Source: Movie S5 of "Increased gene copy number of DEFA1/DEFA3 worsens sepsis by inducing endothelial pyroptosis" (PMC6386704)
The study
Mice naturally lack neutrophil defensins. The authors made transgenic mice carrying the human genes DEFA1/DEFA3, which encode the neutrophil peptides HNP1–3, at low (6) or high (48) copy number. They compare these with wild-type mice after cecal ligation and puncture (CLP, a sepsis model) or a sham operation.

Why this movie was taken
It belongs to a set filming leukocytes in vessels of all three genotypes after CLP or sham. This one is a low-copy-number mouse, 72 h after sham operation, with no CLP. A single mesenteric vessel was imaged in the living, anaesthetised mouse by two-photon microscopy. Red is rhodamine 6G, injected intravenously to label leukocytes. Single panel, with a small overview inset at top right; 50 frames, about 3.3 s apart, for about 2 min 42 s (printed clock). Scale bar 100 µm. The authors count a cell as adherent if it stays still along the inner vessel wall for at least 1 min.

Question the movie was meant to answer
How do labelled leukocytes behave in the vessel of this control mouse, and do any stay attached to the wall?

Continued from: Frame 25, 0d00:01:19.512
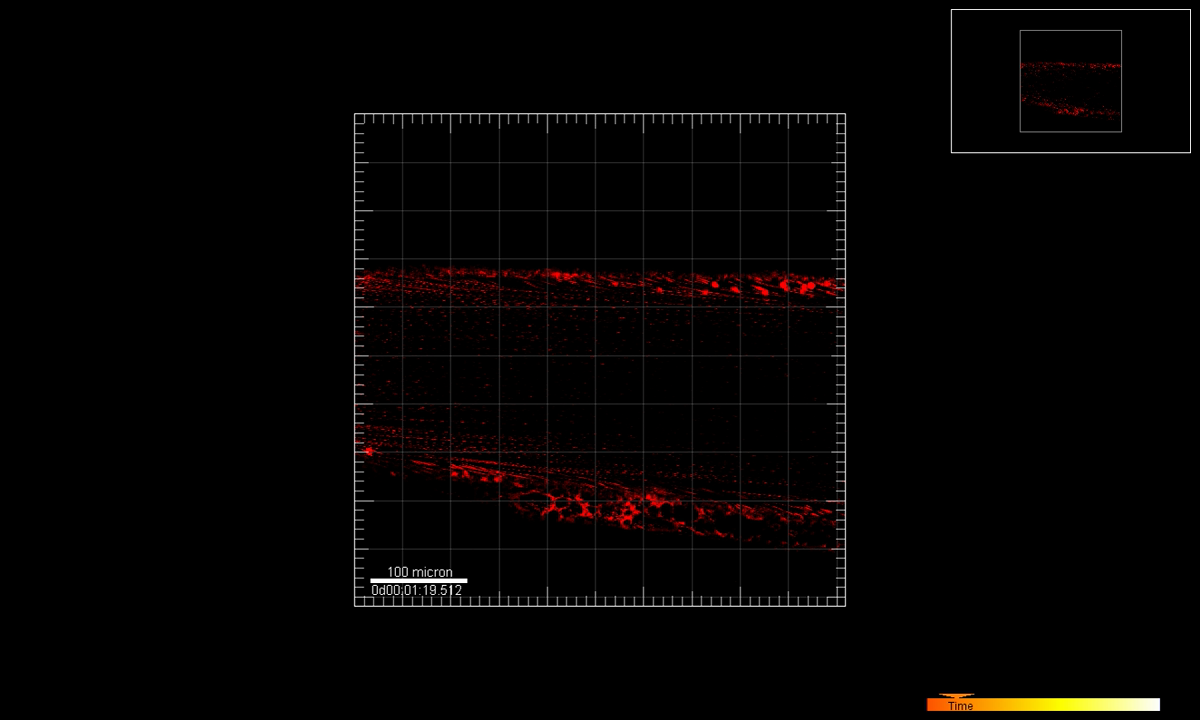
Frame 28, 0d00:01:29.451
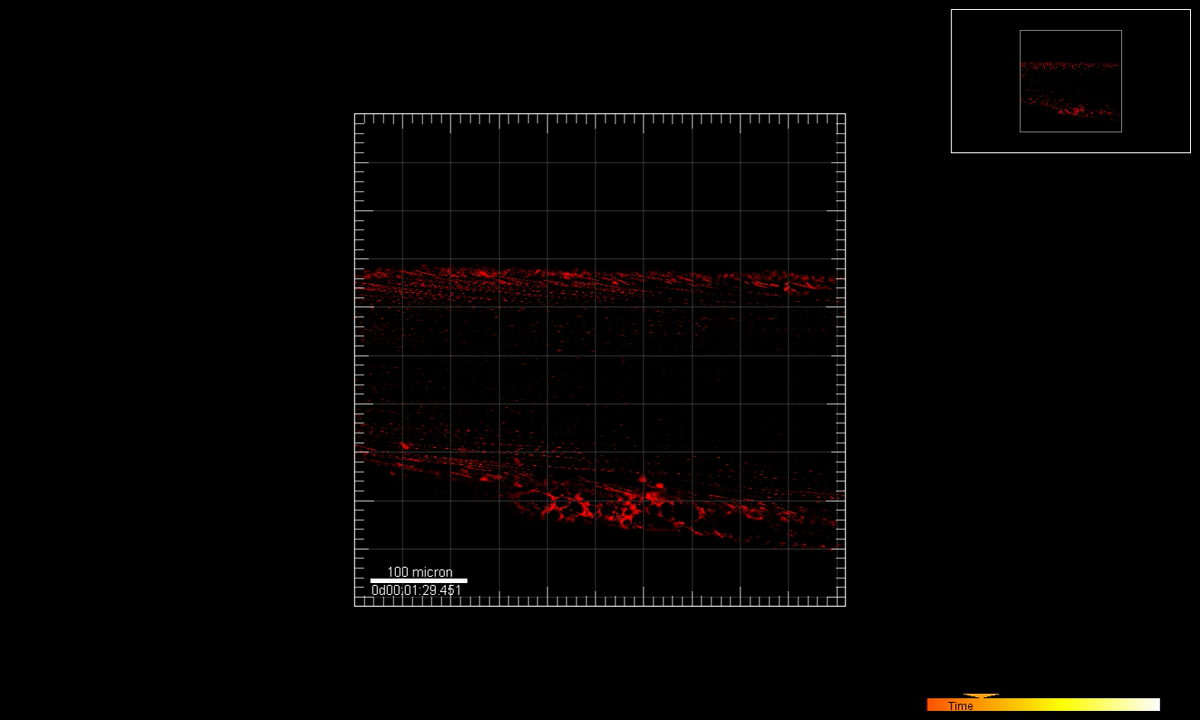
Leukocytes have cleared from the straighter endothelium again, so this wave too passed without lasting attachment. The dense set nearing the wide end at 79.5 s had a plausible counterpart at its downstream limit by 83 s; three or four cells followed at 86 s, and now mostly streaks remain. One wide-end site carries signal in all four frames because the fixed body of about 5 µm sits there. Passing leukocytes change the apparent size and shape of that signal, and the body alone is left now that they have gone.

On the opposite wall, the upstream cells left by 83 s, about five replaced them by 86 s, and those have gone too. Two cells now sit at the network's luminal edge. If they came from that group, they covered at least 150 µm in 3.3 s (about 45 µm/s), faster than earlier estimates, perhaps with fewer or shorter selectin bonds, though this match is insecure. Such a speed is still far below that of the marginal streaks and within the range reported for P-selectin rolling in mouse venules (about 33–44 µm/s on average; PMC3102115). The network remains in place, as resident tissue would.

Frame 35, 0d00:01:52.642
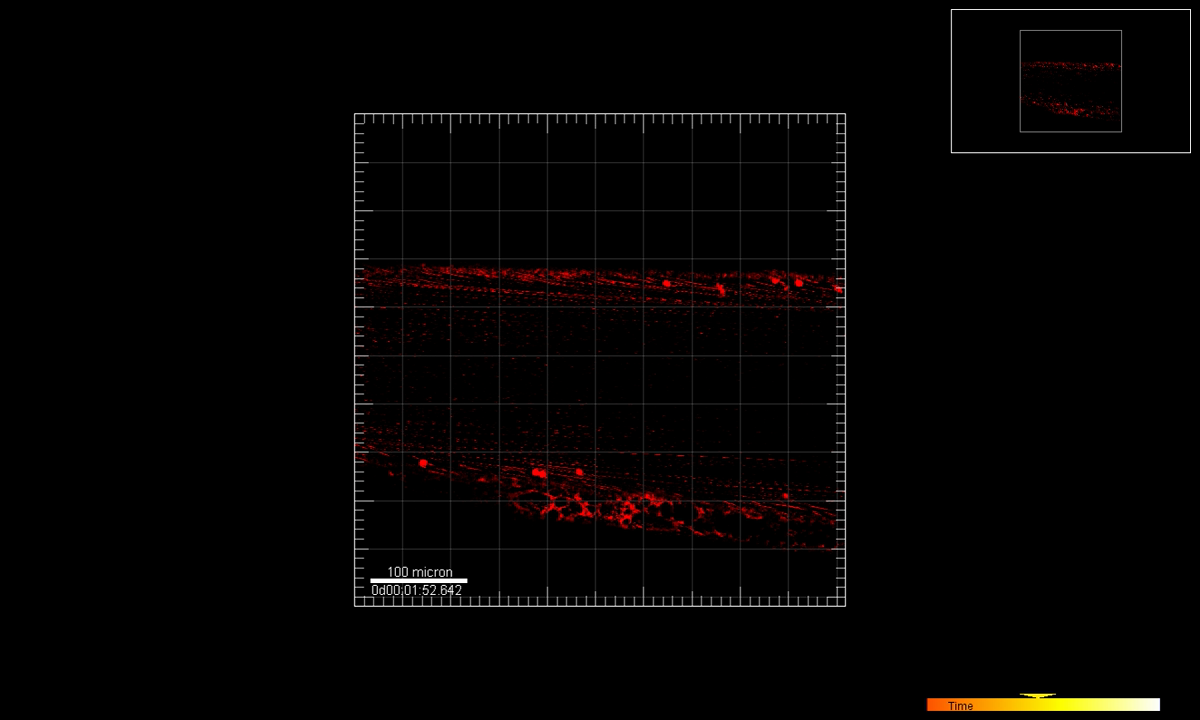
Leukocytes are still streaming along both walls without arresting. The wall bearing the network shows the same sequence twice: a group upstream at 1:36 is followed by cells at the network's luminal edge at 1:39, and another upstream at 1:46 by a tight pair at that edge at 1:49. These matches imply about 40–45 µm/s, and the repetition supports the similar estimate at 1:26–1:29. That edge has now emptied, while three cells sit upstream. On the straighter wall, likely matches advance about 100 µm per frame (30 µm/s). Its wide-end site held large cells at 1:33 and 1:36 but by 1:39 had cleared to the small fixed body alone.

These speeds are compatible with P-selectin rolling, and in the mouse cremaster, surgical exteriorisation alone rapidly brings P-selectin to the endothelial surface and provokes rolling (PMC4396399). Preparing the mesentery could do the same, which would explain rolling in a sham animal, though selectins are not labelled here. The network keeps its form and still looks resident.

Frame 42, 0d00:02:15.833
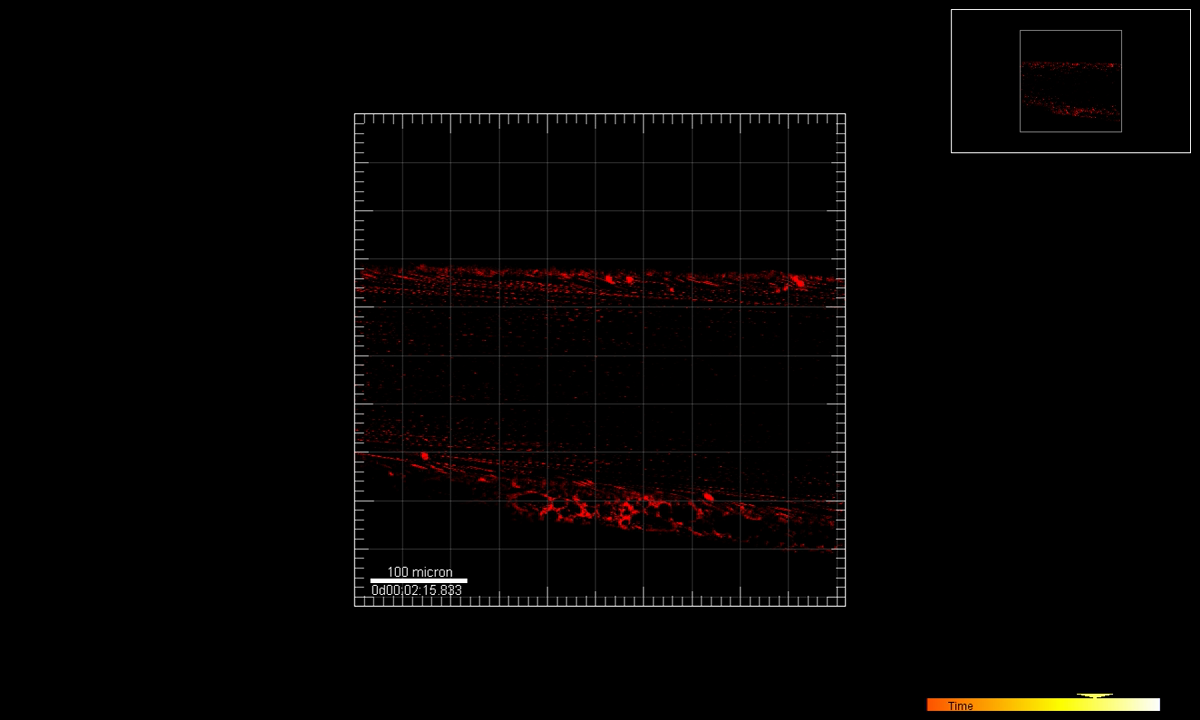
Leukocytes travel along the straighter endothelium at a fairly steady pace without arresting. A fresh wave follows a thinner interval around 1:59. A bright cell in mid-stretch at 2:09 has likely counterparts about 95 µm downstream at 2:12.5 and 85 µm farther on now. With neighbours making similar steps, this supports roughly 26–30 µm/s. The wide-end site held signal from 2:06 to now, but the lasting part of it is the small fixed body; at this speed each large cell would leave within one frame, so the rest is turnover. Fast selectin rolling could explain this, though 3.3 s sampling would hide its stop-and-go steps.

On the opposite wall, possible matches at 1:56 and 1:59 imply about 50–55 µm/s, faster than before. These cells are perhaps farther from the endothelium, in quicker flow, or making fewer bonds. They pass along the luminal side of the network, which keeps its position, consistent with its belonging to the wall or perivascular tissue. No leukocyte-sized round cell meets the 1-min criterion.

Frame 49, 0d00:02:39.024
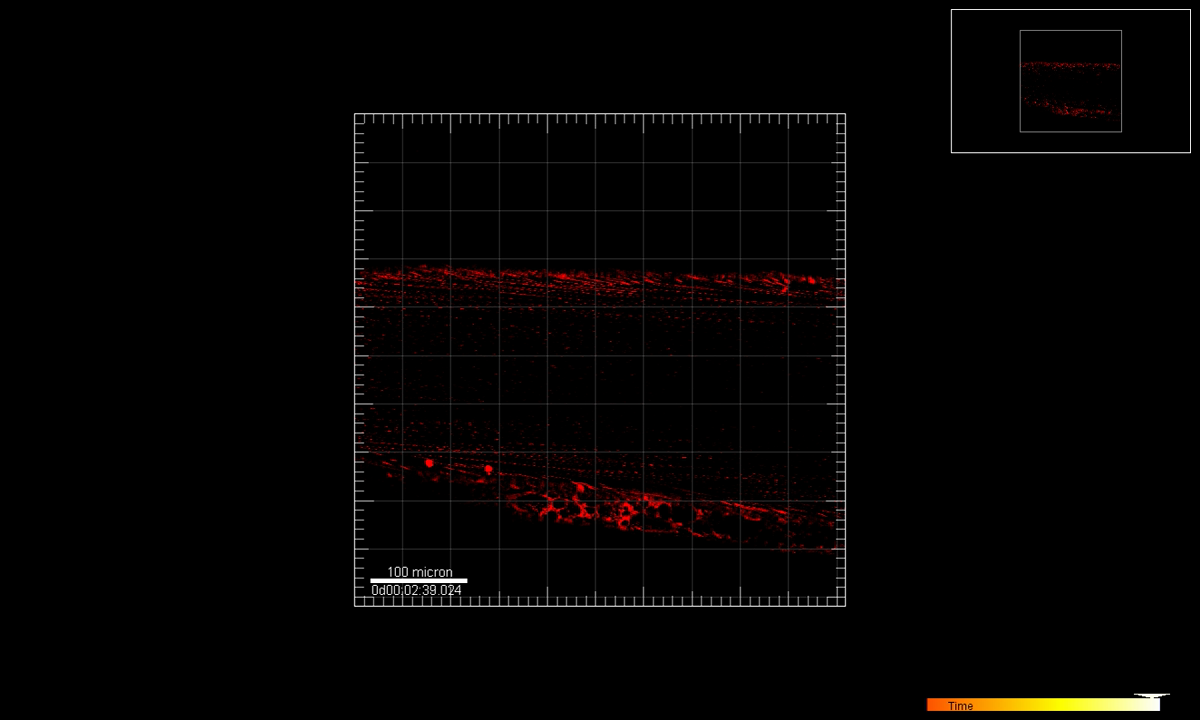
Leukocytes have sent one more wave along the straighter endothelium, and it has largely cleared without arrest. Numbers peaked at 2:22–2:26 with roughly ten round cells in the wide half, thinned by 2:32, and few remain now. Early and late matches still step about 85–90 µm per frame (26–27 µm/s), fitting fast selectin rolling. Between 2:22 and 2:26, however, two groups appeared in similar places with little visible supply behind them. The groups stand about one such step apart, so the rear one may have moved into the front one's place while new cells entered the focal plane; brief slowing is also possible. At the wide end the large cells have left and only the small fixed body remains in place.

On the opposite wall, round cells at one upstream site at 2:16, 2:19 and 2:22 lie within about 10 µm of one another from frame to frame, which could be one slow roller at a few µm/s or successive visitors; the site was empty by 2:26 apart from streaks. A network-edge site was occupied at 2:26, empty at 2:29, occupied at 2:32 and clear again by 2:36, so these were separate visits. Two new cells now sit upstream, and the small fixed body beside this wall is still there.

With the network in place and probably resident, no leukocyte-sized round cell meets the 1-min criterion. This sham vessel shows abundant transient contact but no demonstrable firm leukocyte adhesion.

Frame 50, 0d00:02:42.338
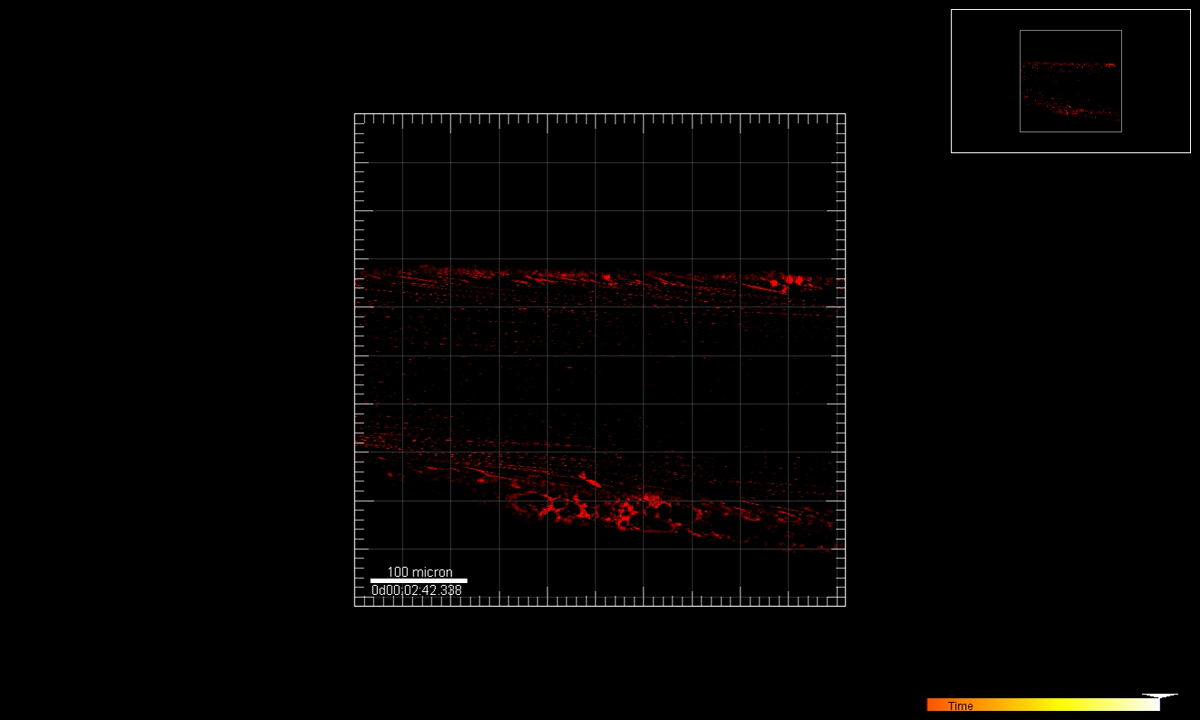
Leukocytes are still being carried past both walls as the movie ends, with no switch to firm arrest. On the network-bearing wall, the two upstream cells and the rounded body at the network's edge have left their sites within 3.3 s. An elongated body about 30 µm long now lies just luminal to the network. Its smear along the flow implies several hundred µm/s, whereas the two departed cells were round and slow a moment ago, so it is probably another cell carried past with little contact rather than one of that pair. The elongation is motion during scanning, not spreading.

On the straighter wall, three round cells now crowd the wide end, just beside the small fixed body that has stayed there all along. They have no clear upstream counterparts, so they may have entered the focal plane or replaced earlier visitors; lasting capture cannot be tested here.

The network still looks resident. Only two bodies outside the network, about 5–6 µm long, one at each wall, can be followed in place to the end, and they are too small to be called adherent leukocytes. With no leukocyte-sized cell held for 1 min, this sham vessel shows transient contact, probably selectin-mediated, without demonstrable integrin-mediated adhesion; it cannot isolate any HNP1–3 effect.

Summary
In venules generally, leukocytes pushed to the margin can tether briefly through selectins. Arrest requires integrins to switch to firm binding, and neither step is labelled here. In this vessel, probably a large venule or small vein, marginal leukocytes passed along both walls throughout the recording. On the straighter wall about nine round cells were visible per frame in the first 33 s and about five thereafter, with waves around 0:23, 0:40–0:46, 1:16 and 2:22–2:26 that each largely cleared within seconds. Displacements there favour travel toward the wide end at roughly 13–32 µm/s, clearest at 1:16–1:19 and 2:09–2:16 (26–30 µm/s). On the opposite wall, insecure matches range from 20 to 55 µm/s. Bodies in the same marginal layer streak past at about 1 mm/s or more, so the round cells are strongly slowed by the wall. Fast selectin rolling (about 33 µm/s in mouse cremaster venules; PMC3102115) fits better than free drift. A few smeared, elongated bodies moved at several hundred µm/s and were probably not rolling.

A ring-shaped network lies outside the streaming blood and kept its position apart from a slide of about 5 µm shared with the opposite wall. Its upstream rings became several times brighter while the marginal streaks dimmed, which slow focal drift explains better than leukocyte recruitment.

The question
Labelled leukocytes make transient passages along the endothelium, and no leukocyte-sized round cell outside the network stays in place for 1 min. The movie answers this well for the plane imaged. Through-traffic is clear from the rearrangement between 0:00 and 0:03 and the shifts at 1:16–1:19 and 2:09–2:16. In the companion movie of a high-copy mouse after CLP, a dozen or more such cells hold for about 1 min at the same sampling, so attached cells would have been recognised here. Two smaller bodies do stay for the whole recording: one of about 6 by 3 µm beside the network-bearing wall, probably part of a wall cell, and one of about 5 µm within the marginal stream at the wide end of the straighter wall. The second could be an attached platelet, part of a leukocyte or a wall cell, so it is the one unresolved candidate for attachment. Sampling every 3.3 s allows cells to be swapped, and attached cells hidden within the network or out of plane cannot be excluded. One vessel from one sham mouse cannot show an HNP1–3 effect.

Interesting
1. Leukocytes arrived in waves on the straighter wall, heaviest at the start. Uneven upstream supply, clustering behind slow cells, or fading of rolling provoked by exteriorisation (known in the cremaster; PMC4396399) could contribute; focal drift may exaggerate the decline. I am confident of the fluctuation, not the cause. Faster imaging of a longer segment with upstream branches, plus P-selectin blockade, would separate supply from rolling.

2. On the straighter wall, about nine in ten distinct round cells appeared in the downstream half, while the upstream half showed mainly streaks. Lower shear as the vessel widens might favour capture there, but the opposite wall showed no such downstream excess, so local selectin density or a focal plane that cuts the wall unevenly is at least as likely. Confidence is high for the pattern and low for the cause. Volume imaging, flow measurement and P-selectin staining would test this.

3. The network borders one wall only, with smooth dark centres about 10–20 µm wide or more. A similar mesh borders one wall in the wild-type sham movie, so it is not specific to this genotype. Perivascular fat cells, macrophages or mesothelial cells are candidates, and they could influence passing leukocytes locally. A position outside the lumen is likely; identity is a guess. An endothelial label with lipid, macrophage, mesothelial and leukocyte markers would settle it, and tracking speeds beside and away from the network would test influence.

